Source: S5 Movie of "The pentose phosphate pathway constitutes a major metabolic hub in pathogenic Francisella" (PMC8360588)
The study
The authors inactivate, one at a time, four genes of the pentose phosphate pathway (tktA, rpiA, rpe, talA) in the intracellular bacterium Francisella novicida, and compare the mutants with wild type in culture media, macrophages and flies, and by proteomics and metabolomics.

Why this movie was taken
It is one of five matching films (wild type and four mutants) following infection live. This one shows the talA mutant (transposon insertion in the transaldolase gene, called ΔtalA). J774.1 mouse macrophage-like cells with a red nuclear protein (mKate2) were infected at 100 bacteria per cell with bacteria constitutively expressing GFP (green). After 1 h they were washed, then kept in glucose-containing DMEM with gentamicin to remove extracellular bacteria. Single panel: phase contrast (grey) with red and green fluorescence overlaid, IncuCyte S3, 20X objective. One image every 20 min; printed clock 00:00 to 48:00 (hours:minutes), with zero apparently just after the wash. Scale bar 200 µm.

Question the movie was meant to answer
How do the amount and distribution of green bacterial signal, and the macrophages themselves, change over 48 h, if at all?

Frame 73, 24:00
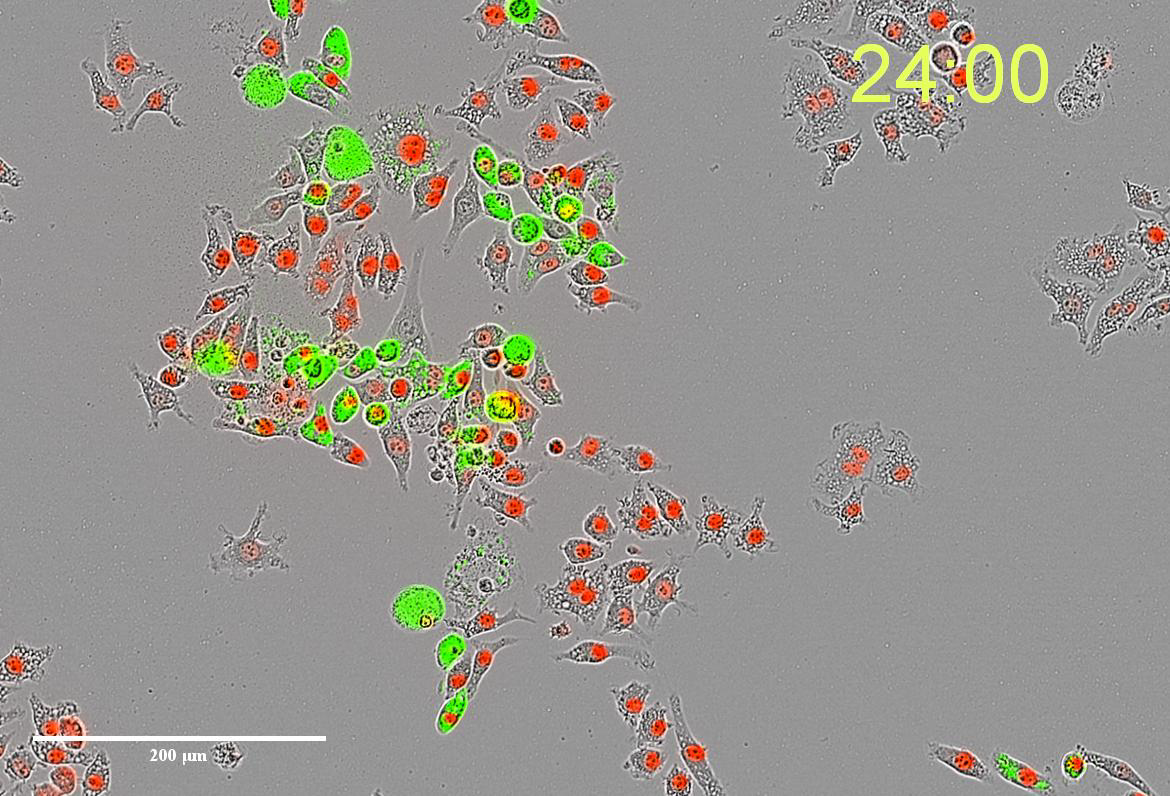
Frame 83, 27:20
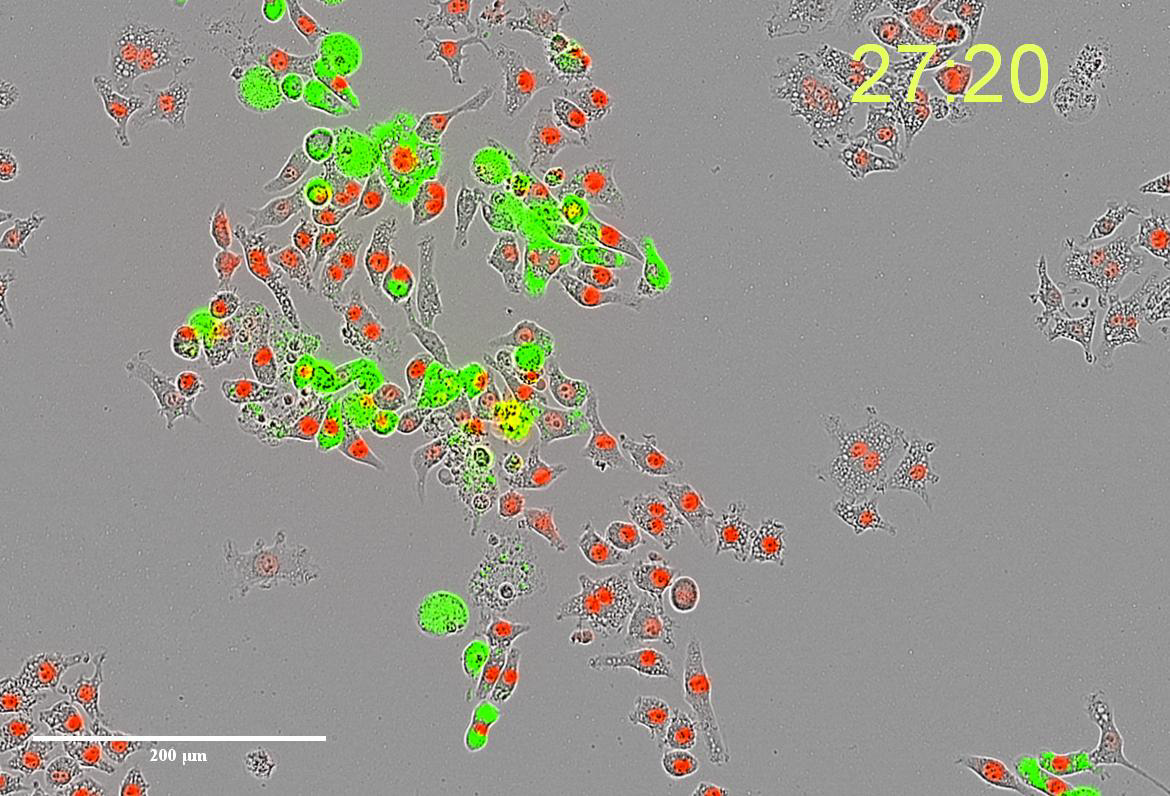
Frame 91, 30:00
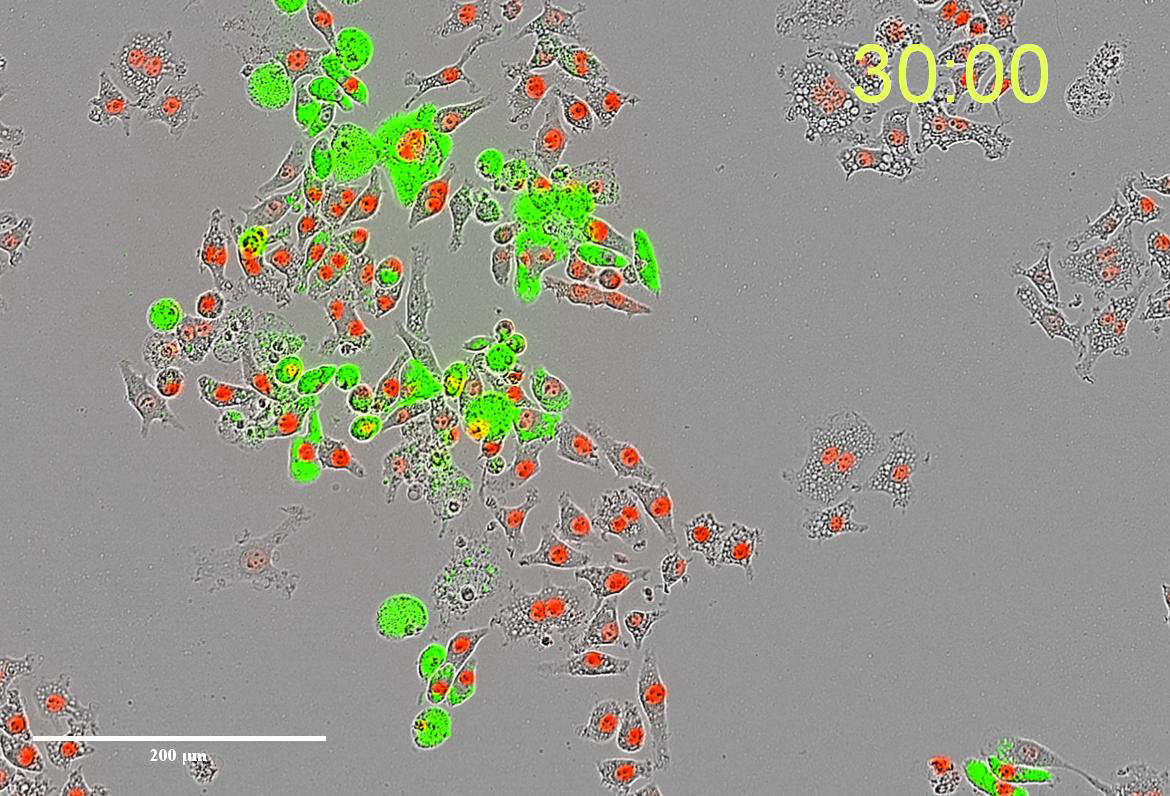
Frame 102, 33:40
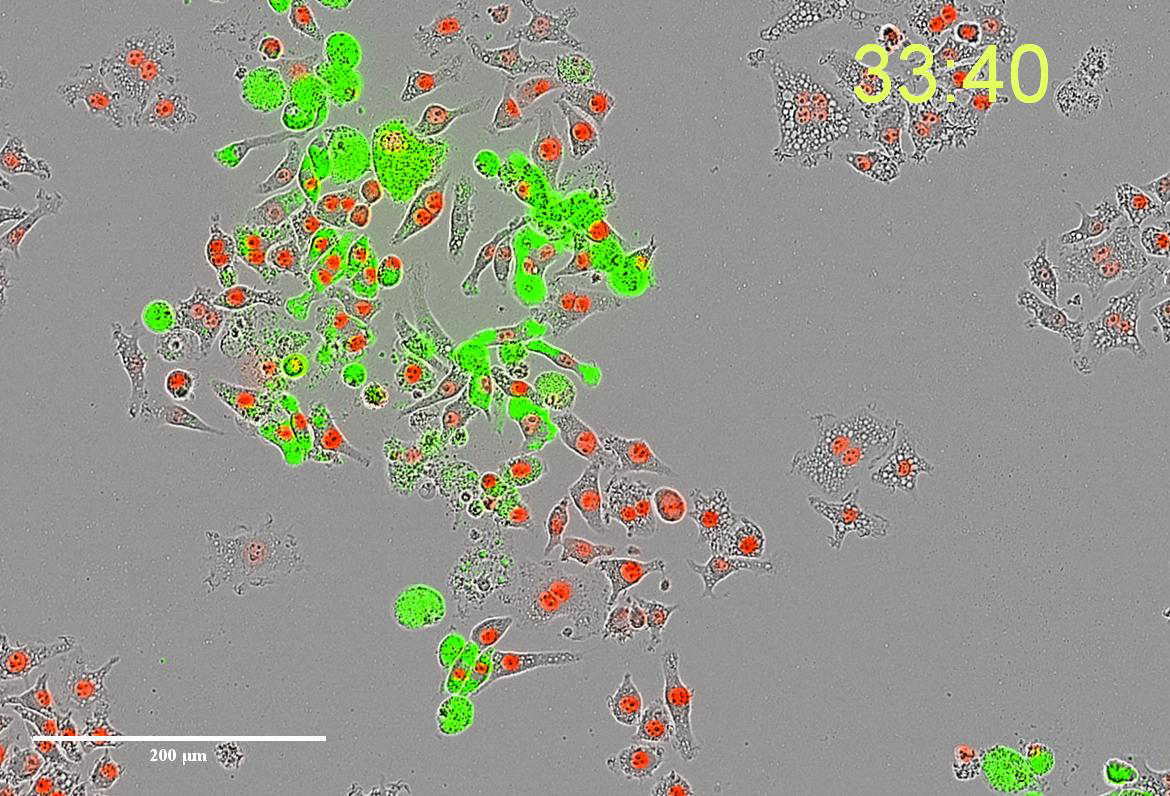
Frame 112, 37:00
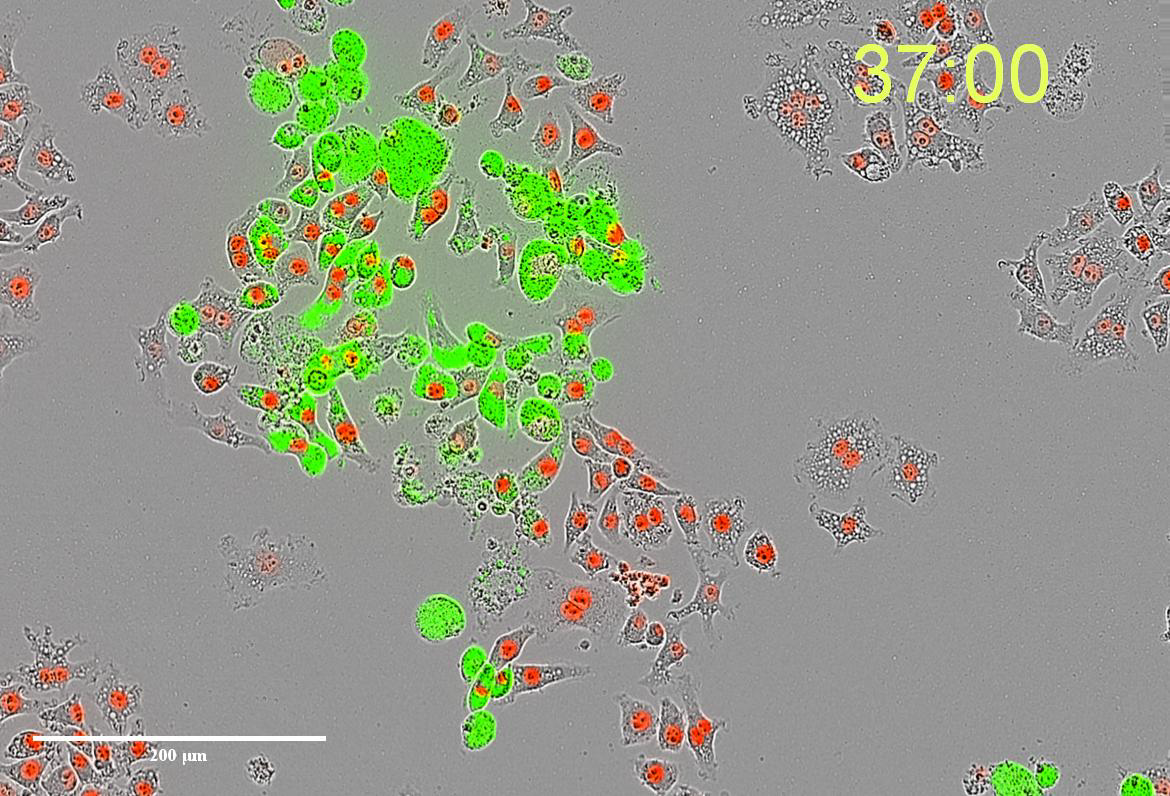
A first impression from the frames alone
Bacterial signal stops rising after a sparse host loses its membrane: two kinds of corpse. Seen: the vacuolated macrophage dies at 21:40 with sparse grains and keeps about the same pattern to 48:00, while living neighbours go from grains to filled within hours. Other grainy ghosts also stay sparse. Hosts that die filled remain dense GFP bodies. Inference: membrane failure stops growth, perhaps because gentamicin enters or the cytosolic niche is lost. Early lysis would then be a dead end for the bacteria and late lysis would not. This argues against corpses being general shelters.

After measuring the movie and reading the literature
Four dead host cells barely gained bacterial glow
In one movie, none of four dead macrophages holding scattered glowing bacteria filled up during the 10 to 26 hours left, while two living infected neighbours filled in about six hours; however, two of the four did get somewhat greener, and two packed cells burst into sparse remains, so sparse remains do not mark early death.

What cannot be settled comes first. There is no gentamicin-free arm, viability stain, permeability dye or raw GFP channel, so why bacteria stop accumulating, and whether they are alive, are untested. The idea that early lysis gives sparse corpses and late lysis dense ones came out against: two filled hosts burst to sparse remains.

A macrophage full of vacuoles sits below the main infected cluster. It gains scattered green bacteria from about 18 h and dies between 21:20 and 21:40: the faint red nucleus disappears, the vacuoles collapse and the remains stop moving. Over the next 26 h it does not fill. Its summed granule signal stays flat. Against this, its mean green roughly doubles and more pixels cross threshold; spreading haze probably explains much of it, but slow growth is not excluded. Of three other ghosts, one rises by about a quarter, one is flat and one falls. So 0 of 4 filled, but 2 of 4 trend upward. Two living red-nucleated neighbours, measured the same way, filled in about six hours.

Filled hosts can persist as dense round bodies with a near-constant outline, 2 of 2 measured, but the display is near saturation and their content cannot be followed. The two living cells that had filled then burst at frames 114-116 and lost most of their bright area within 40 minutes, leaving grains and spray. One grainy cell without a visible red nucleus later filled; its changing shape suggests it is alive, but if it were dead it would refute the claim.

The best reading, limited to these four ghosts, is that bacterial accumulation slows strongly when the host loses integrity, and that the remains keep their load at death minus whatever escapes. Gentamicin, present throughout, and loss of the cytosolic niche would look the same.

The wild-type movie shows similar ghosts, dense bodies and bursts by eye only; three mutants are uninformative. In the source paper, Fig 5, S5, S7 and S8 Figs and the text give population totals, infected fractions, per-cell areas and cytotoxicity, and do not follow corpses. The nearest paper opened found the opposite in M. tuberculosis, 90 of 92 dead cells showing growth. Host death restricting Legionella is already reported (abstracts). What is new is small: four ghosts, chosen by eye, with an obvious antibiotic explanation.

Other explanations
1. Niche loss without gentamicin: same images expected; about 0.35 as main cause; not separable here.
2. Sparse remains as leftovers after spilling: seen for 2 hosts at frames 114-116. A was already sparse while alive, so it does not explain A. Not checked one by one for B-D.
3. Slow growth in ghosts, not arrest: A and B rise; about 0.25. Haze is an alternative source of the rise.
4. Bacteria already not growing before death: A's host gained grains between frames 55 and 65, so unlikely for A; not tested for B-D.
5. Growth balanced by loss, GFP decay or bleaching: not excluded (about 0.15).
6. Display artefact: saturation makes the plateau of filled bodies uninformative; haze inflates sparse ghosts.
7. Misclassified death: one grainy cell with no visible red nucleus fills over frames 114-134. Its changing shape suggests a living red-negative host, but no dye confirms it; if dead, it refutes the claim.

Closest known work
Nearest opened paper: PMC5319838. Single macrophages imaged before and after death; M. tuberculosis grows faster in dead cells (90 of 92 positive slopes; doubling about 21 h against >100 h live). Same kind of measurement, opposite direction, different bacterium. Left as new: only four F. novicida ghosts, under gentamicin, that did not fill.
PMC10987565 (passages opened): same laboratory, WT F. novicida, same red J774 cells and gentamicin; studies cell-to-cell transfer; passages read do not follow corpses.
Abstracts only: PMC5350509, M. tuberculosis replicates in necrotic macrophages; PMC7304631, models Francisella host rupture releasing bacteria; PMC12239575 and PMC10275475, host death restricts Legionella, same principle; PMC10611922, pyroptotic corpses retain organelles.

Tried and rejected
The first regions for two filled corpses missed them and were replaced (a check by). The giant-macrophage region in a check included a neighbour that filled later, so its rise after frame 108 was discarded; no after-death plateau was obtained for that cell. Fill3 and the burst disc in a check overlap neighbours and are not used as plateaus. Raw mean green in A was judged contaminated by haze, but its rise is reported as evidence against. Granule contrast at frames 66-69 is unreliable (33 ± 16), so the reference starts at frame 70. Whole-field drift was not used; ghosts were tracked locally. Wild-type ghosts were not measured. Gentamicin against niche loss could not be tested.

